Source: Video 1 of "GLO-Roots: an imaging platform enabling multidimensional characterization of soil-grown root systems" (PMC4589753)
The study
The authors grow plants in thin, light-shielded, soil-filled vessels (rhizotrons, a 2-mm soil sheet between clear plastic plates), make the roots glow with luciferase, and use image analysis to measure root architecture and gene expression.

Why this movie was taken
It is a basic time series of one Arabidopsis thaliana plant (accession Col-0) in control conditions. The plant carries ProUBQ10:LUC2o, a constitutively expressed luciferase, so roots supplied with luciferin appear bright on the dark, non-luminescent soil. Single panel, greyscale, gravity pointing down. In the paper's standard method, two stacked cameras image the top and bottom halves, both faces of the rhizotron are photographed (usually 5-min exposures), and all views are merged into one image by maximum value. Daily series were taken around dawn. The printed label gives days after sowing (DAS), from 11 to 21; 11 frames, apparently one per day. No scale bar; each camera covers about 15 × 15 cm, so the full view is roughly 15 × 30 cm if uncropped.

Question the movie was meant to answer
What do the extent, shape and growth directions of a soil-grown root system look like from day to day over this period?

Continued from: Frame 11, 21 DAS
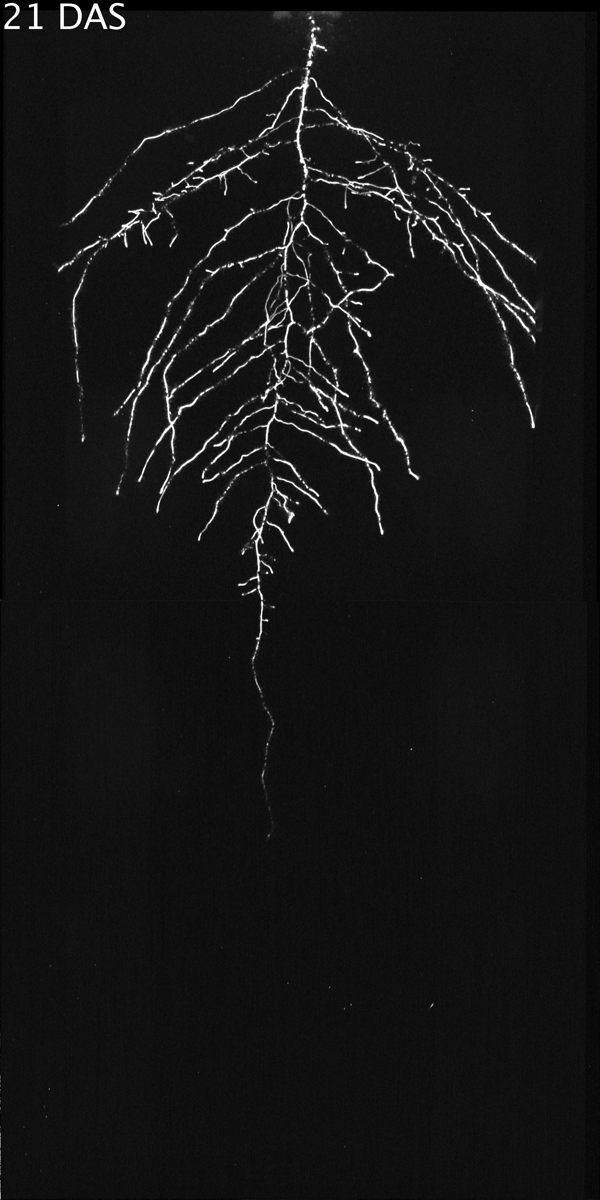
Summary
Each growing root tip supplies cells that elongate behind it and bends in response to gravity. Older tissue, days behind the tip, releases new branches whose meristems repeat this at shallower angles. At 11 DAS this plant showed a single primary root about 5 cm deep (distances assume an uncropped view). Laterals stood out from 12 DAS, and the branching front then followed the primary tip down, always leaving a few centimetres unbranched. Laterals supplied most new length from 13 DAS, and from 14 to 16 DAS the primary gained only about 1 cm per day while the upper laterals spread outward. From 17 DAS, the primary and many laterals sped up together, and the primary reached about 2 cm per day by 21 DAS. Third-order branches were clear by 19 DAS and filled soil between established roots. From 19–20 DAS the outermost tips stopped at matching limits, probably the vessel walls, while many laterals turned downward. At 21 DAS the primary was about 20 cm deep.

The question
The root system grew from a nearly vertical line at 11 DAS to a shape widest in its upper third and tapering to a bare primary at 21 DAS. Visible depth was roughly 5, 10, 12, 16–17 and 20 cm at 11, 14, 16, 19 and 21 DAS. Width was about 3, 5.5 and 12 cm at 14, 16 and 19 DAS, then unchanged. Total visible length rose from about 6 cm to 23, 42, 113 and 180 cm on those same days, an underestimate where roots overlap; almost nine-tenths was lateral at the end. The primary kept returning to vertical after each deflection. New lateral growth steepened from about 60–75° off vertical at 13–14 DAS to 20–25° at 21 DAS. The movie answers clearly for this one plant's shape and directions, but only partly for extent: spread is probably wall-limited after 19 DAS, faint or soil-covered roots can be missed, and one plant shows no variation.

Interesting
First, the unbranched zone shrank from about 4 to 2.6 cm by 16 DAS, then widened to 5.4 cm, yet the time since the tip had passed its upper end changed less, from about 2.2–2.6 days up to 16 DAS to 2.8–3.1 days later. Lateral development may therefore run largely on time rather than distance; emergence about 42 hours after induction in Col-0 seedlings (PMC4506504), plus time to grow visible, fits. In the study's other control plant (Video 2), the visible primary slowed to a few millimetres per day after 17 DAS, and branches then closed to within about 1 cm of its tip, as a time rule predicts. I am moderately confident, since short stubs can escape detection. Slowing the primary and tracking primordia with a founder-cell reporter would test it.

Second, primary and lateral tips accelerated together from 17 DAS. A shared supply, perhaps carbon from an enlarging shoot, is plausible, since shoot light and sugar act together to promote root growth (PMC8715079). The synchrony is fairly sure, the cause is not, and the other control plant's primary slowed at this age, so the speed-up is not a fixed stage. Shading or partial defoliation, with leaf area and soil water measured, would test it.

Third, laterals steepened late, including those in apparently open soil on the left, where growth far from the primary went from about 55–60° off vertical at 17–18 DAS to about 20° at 20–21 DAS. Arabidopsis laterals are known to end a constant-angle plateau phase with a second downward bend (PMC5979548), which this may be, though walls, obstacles or drying soil could contribute. I am fairly sure of the steepening, less of its cause. Wider vessels, controlled moisture, reorientation of the vessel and starch-deficient mutants would separate these explanations.

